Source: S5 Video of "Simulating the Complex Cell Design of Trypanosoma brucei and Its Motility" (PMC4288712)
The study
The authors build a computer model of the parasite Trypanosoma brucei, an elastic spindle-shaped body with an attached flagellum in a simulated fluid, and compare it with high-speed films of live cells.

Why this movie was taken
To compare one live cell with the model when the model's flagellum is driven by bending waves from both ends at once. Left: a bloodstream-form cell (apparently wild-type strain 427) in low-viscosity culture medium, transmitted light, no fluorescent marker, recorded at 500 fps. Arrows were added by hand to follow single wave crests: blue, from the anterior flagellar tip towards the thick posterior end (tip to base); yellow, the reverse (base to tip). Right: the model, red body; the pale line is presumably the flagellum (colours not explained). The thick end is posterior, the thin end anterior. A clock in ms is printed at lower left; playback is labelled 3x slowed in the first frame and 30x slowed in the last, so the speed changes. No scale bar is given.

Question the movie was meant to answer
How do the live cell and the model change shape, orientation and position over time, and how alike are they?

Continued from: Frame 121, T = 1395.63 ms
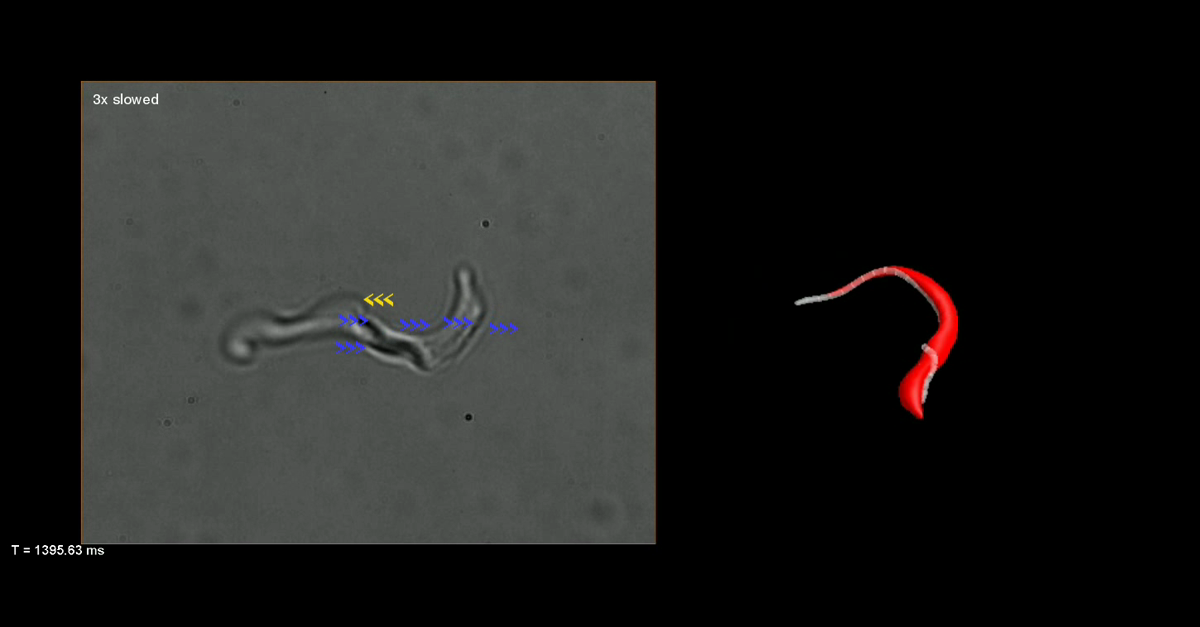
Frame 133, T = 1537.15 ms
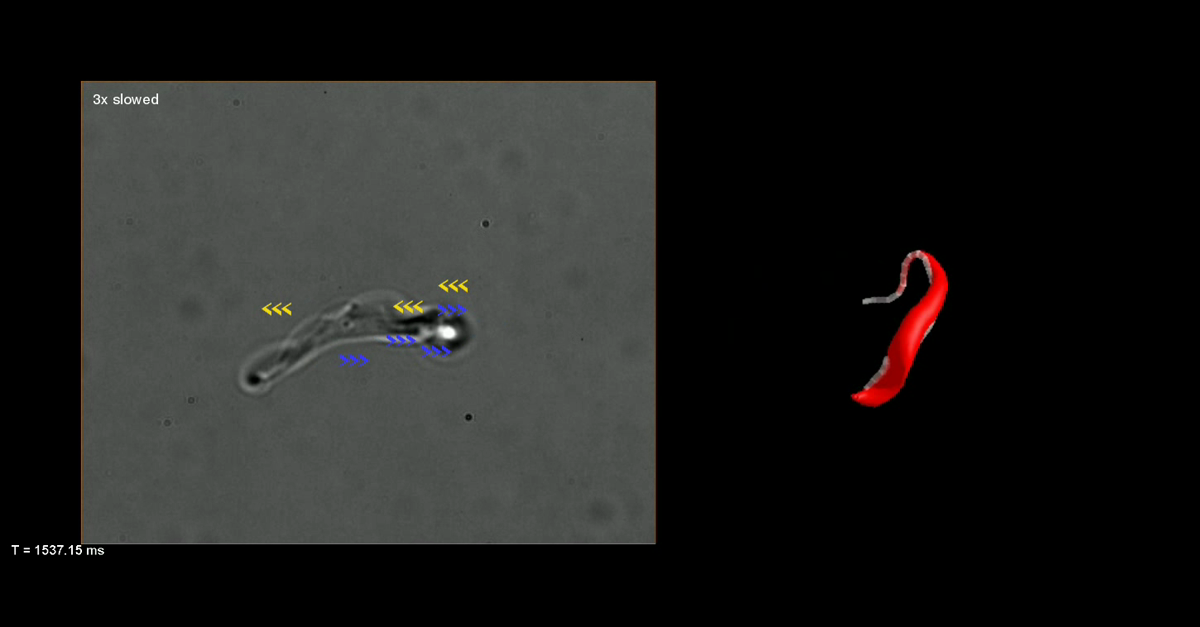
The trypanosome's base now initiates waves as often as the tip, two each, and the cell unbends and rolls or tilts on the spot with no clear net travel. Base-to-tip crests join by 1420 and 1488 ms, only about 70 ms apart, so the slow 230 ms base rhythm I suggested does not hold. Tip-to-base crests join by 1444 and 1512 ms, first marked well behind the tip, perhaps because defocus hides their origin. Opposing crests still pass each other at nearly equal speeds; both directions are slightly slower posteriorly, consistent with mild stiffness or tilt.

The anterior part foreshortens, straightens by 1468 ms, loops out of focus, then re-extends. The posterior stays upturned until about 1512 ms, then turns end-on within 25 ms, leaving a smooth arch; so quick a change probably includes rotation out of plane.

The model's anterior counter-bend sharpens, opens, then hooks again as its flagellum shifts sides, suggesting rolling. Its posterior swings toward the tip side but stays in view.

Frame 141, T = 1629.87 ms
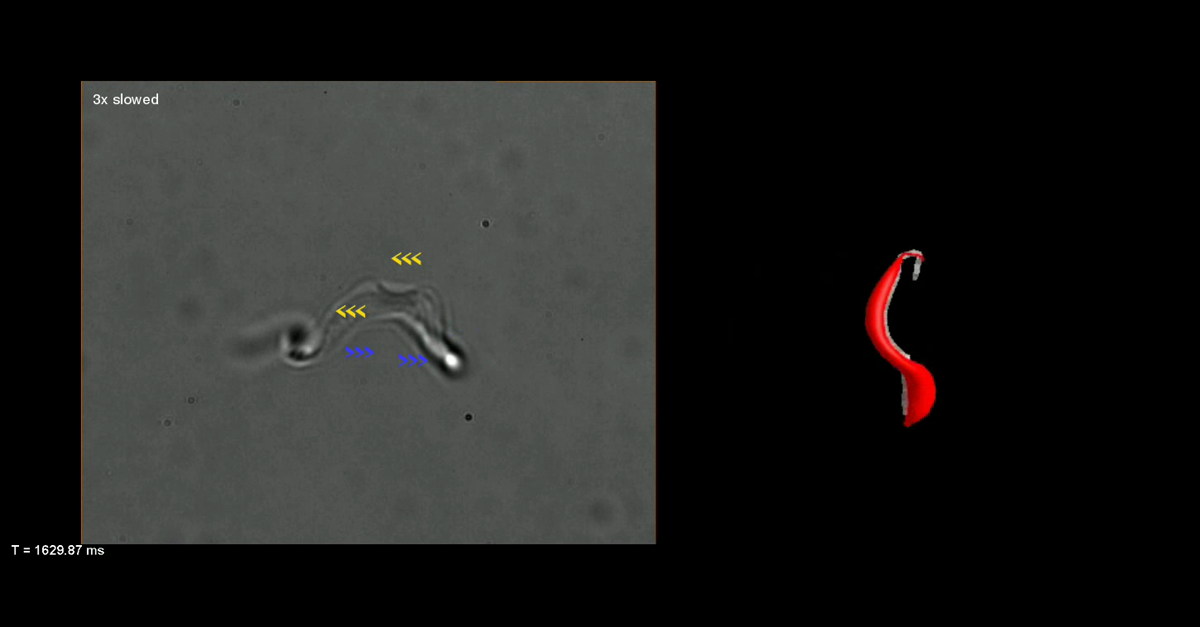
The trypanosome's opposing waves now look almost matched, and the cell keeps reshaping in place. The two base-to-tip crests that remain and the tip-to-base crests have similar spacing and nearly equal speeds. Near 1581 ms, and again near 1620 ms, two opposing pairs meet at once, probably giving a partly standing, rocking bend rather than sustained thrust. Tip-to-base crests do not clearly slow posteriorly, so stiffness there again seems minor.

The tip gains one marked crest by 1571 ms, and the base none. Three tip-to-base crests lose their marks near the posterior end and one base-to-tip crest near the anterior end, leaving two against two. The anterior part kinks, extends out of focus by 1596 ms, compacts, then extends blurred again. The midbody arch steepens as the posterior end swings downward, but its tip stays compact and strongly defocused, so it probably still points partly along the viewing axis.

The model foreshortens, hiding its flagellar tip by 1596 ms, then reopens by 1620 ms as an S with the tip hooked to the opposite side. This strongly suggests rolling. Its posterior also points down, but along a steeper body axis.

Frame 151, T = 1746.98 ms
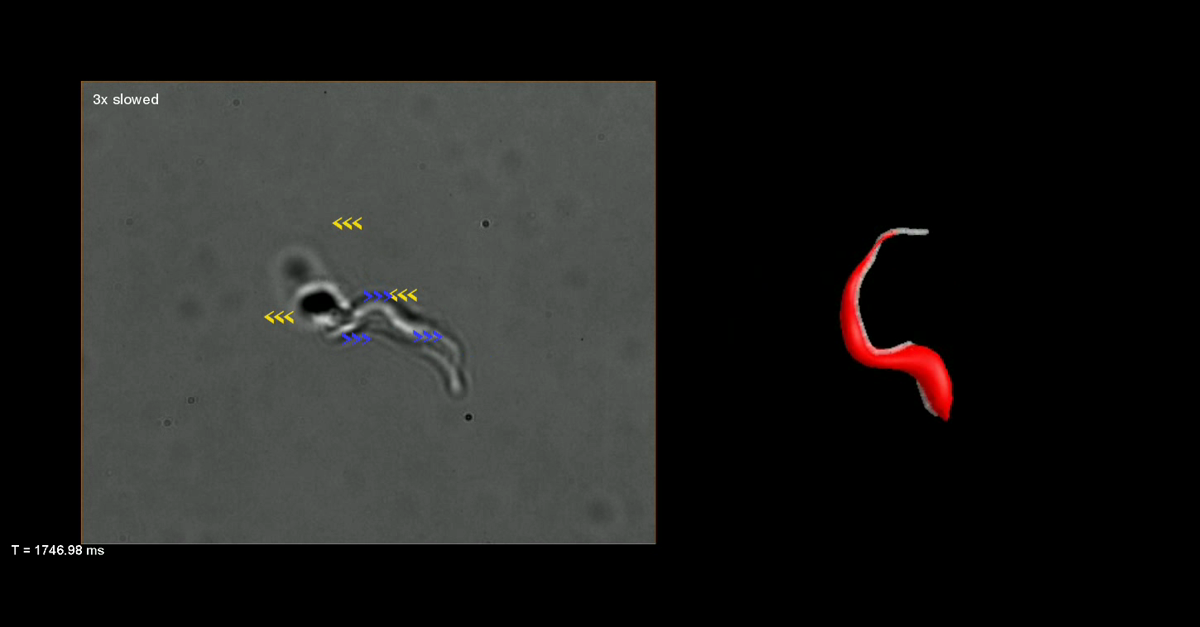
The trypanosome's tip and base keep their waves nearly balanced, so the cell folds and rocks in place with no clear net travel. The tip adds marked crests by 1654 and 1713 ms and the base one by 1688 ms, while one tip-to-base crest leaves the posterior, making three against three. Opposing crests keep passing each other at similar projected speeds, and even the new base wave in the thick posterior is not slowed.

The anterior part straightens, folds at a sharp elbow by 1688 ms, stands nearly across the midbody by 1713 ms, then collapses end-on. The posterior stays end-on until about 1713 ms before emerging as a focused, downward-pointing taper. Both ends tilting within about 35 ms suggests bending combined with roll.

The model's tip hook opens while its posterior straightens, then bends down again. Its posterior flagellum disappears and returns on the same side, suggesting rocking rather than continuous rolling. The posteriors now look alike; the anterior parts do not.

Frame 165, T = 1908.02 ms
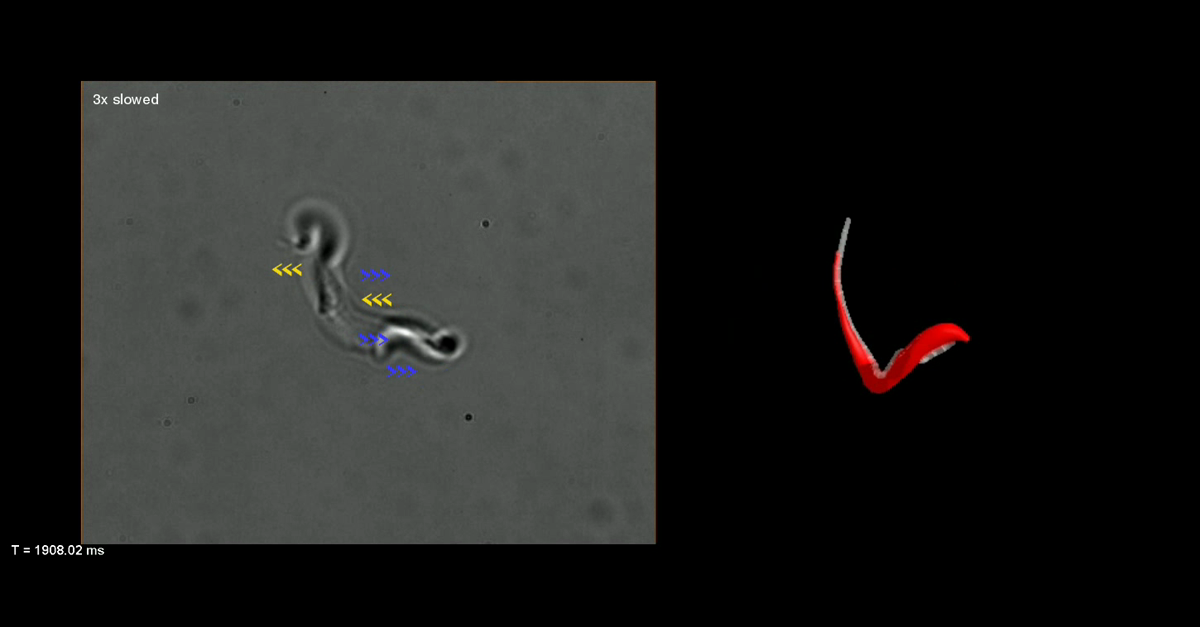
The trypanosome's flagellar tip regains the lead in wave initiation, and the cell opens from a compact fold into a broad bend, its centre shifting by less than a tenth of its length. The tip adds marked crests by 1771 and 1830 ms, the base only one, at 1840 ms and about 150 ms after its last; the tally ends at three tip-to-base against two base-to-tip. The newest base-to-tip crest advances at roughly twice the projected speed of opposing crests, even in the thick posterior, so the near-equal speeds I described do not hold throughout.

The anterior process whips out by 1771 ms, forms a sharp elbow, then straightens by 1849 ms before its tip curls out of focus and hooks. The posterior end swings from pointing down to nearly end-on, suggesting tilt as well as bending.

The model passes through a W-like shape with bends in its anterior part, midbody and posterior, then its posterior rises and its midbody deepens into a V. Its flagellum keeps to the same sides, favouring rocking over full rolling. Both now bend broadly about midbody, but the model's tip is straight where the live one hooks.

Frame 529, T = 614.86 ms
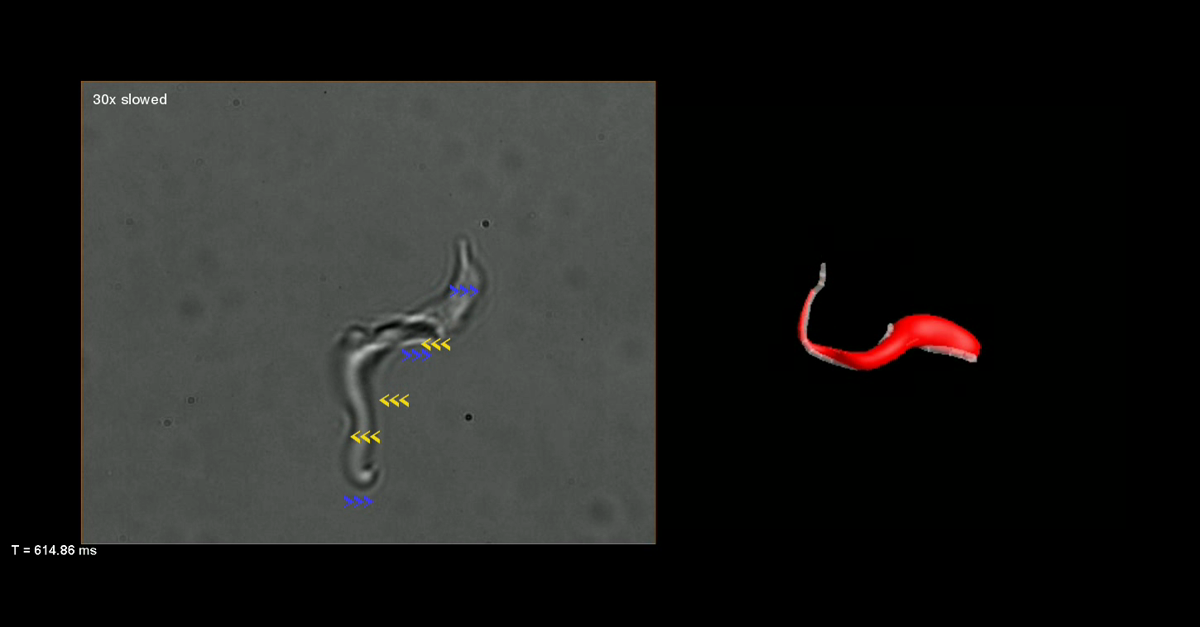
The trypanosome has not reversed its wave pattern or slowed its beating. Its first run continues to 1947 ms, with the hooked anterior part lengthening out of focus, the posterior end still compact and end-on, and one base-to-tip crest meeting a tip-to-base crest at the midbody; the model's V tightens into a sharp kink there. The clock then restarts at zero and the same first 615 ms play again at 30x slowed, so the difference between these frames is not a response. Over the whole first run the cell's centre drifted by only about a fifth to a quarter of its length, toward the side where its anterior end began, so the opposing waves nearly, but not wholly, cancelled its travel; a steady forward swimmer covered 9.2 µm in 364 ms (PMC3499580).

The replayed moment supports my earlier reading. The flagellar tip hooks slightly just as its new crest is marked, while two older tip-to-base crests occupy the posterior half, making three against three base-to-tip crests. The youngest base-to-tip crest sits beside an opposing crest on the midbody, consistent with waves passing along the same axoneme.

The model, also driven from both ends, shows an anterior bend, then an opposite bend in its thick posterior, plus a small reverse kink in the free flagellum. Its S is roughly flipped relative to the live cell's, perhaps only a difference in roll angle, so the likeness is in bending pattern rather than orientation.

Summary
The trypanosome is an elastic, microtubule-stiffened body bent by one attached flagellum. From other work, dynein-driven sliding makes the bends and the attachment zone passes them to the body. Here marked waves start at both the flagellar tip and the base, so the cell reshapes, tilts and probably rolls with little net travel: over 1947 ms its centre drifts about a fifth to a quarter of its length, toward the side where its anterior end began. In other work, persistent forward swimmers beat steadily from tip to base at about 18 Hz, and interspersed base-to-tip beats turn the cell and produce tumbling (PMC3499580).

From 0 to 278 ms its curled anterior part unrolls. By 488 ms its axis is steep and its posterior hook reoriented. It elbows sharply by 561 ms and lengthens by 654 ms. Both ends leave focus by 815 ms. Frequent tip waves return by 1093 ms, and the cell forms a broad trough by 1166 ms with its anterior part tilted opposite to before. It folds its anterior part by 1259 ms, carries nearly balanced opposing waves at 1537–1747 ms, and opens into a broad bend by 1908 ms. The first run ends at 1947 ms; the same first 615 ms are then replayed at 30x slowed. The model, driven from both ends, also arches, forms S-shapes, tilts and rocks or rolls.

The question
The movie answers this partly. Both cell and model bend strongly, reorient and show little net displacement; the model's centre ends within about a tenth of its length of its start. S-like bends are comparable at 0, 615 and 654 ms, though not matched bend for bend. Their orientations often differ: by 1166 ms the live cell is a trough with its anterior part raised, while the model is an arch with its anterior lowered. At 1630 ms the live cell arches beside an out-of-focus anterior part, whereas the model is a steep S. The likeness is therefore in behaviour, not synchronized shape. Defocus, one cell, no scale bar and no reference in the model's view prevent a quantitative comparison of position or roll.

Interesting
1. Opposing marked crests repeatedly pass each other (for example 561, 1396 and 1581 ms). The axoneme might support superposed bends instead of extinguishing one wave; superimposed waveforms from simultaneous opposed waves have been reported in other cells (PMC3499580). Confidence is moderate, because crests were tracked by hand. Three-dimensional high-speed tracking of flagellar curvature could test it.

2. Wave initiation is irregular and favours the tip: marked tip intervals range from about 45 to 150 ms (mean near 77 ms, about 13 per second), and base intervals from about 70 to 340 ms (mean near 190 ms, about 5 per second). The two ends may have separate, load-sensitive initiation. Confidence is moderate for irregularity, low for the cause; defocus hides some origins. Automated curvature records from many cells, at varied viscosity or with tip or base regulators depleted, would help.

3. Base-to-tip crests range from about one-third of the opposing projected speed (278–488 ms) to twice it (by 1908 ms). Wave interaction or changing load could alter propagation, but tilt is an equally good explanation, so confidence is low. Measuring speed along the three-dimensional flagellar path would separate these.

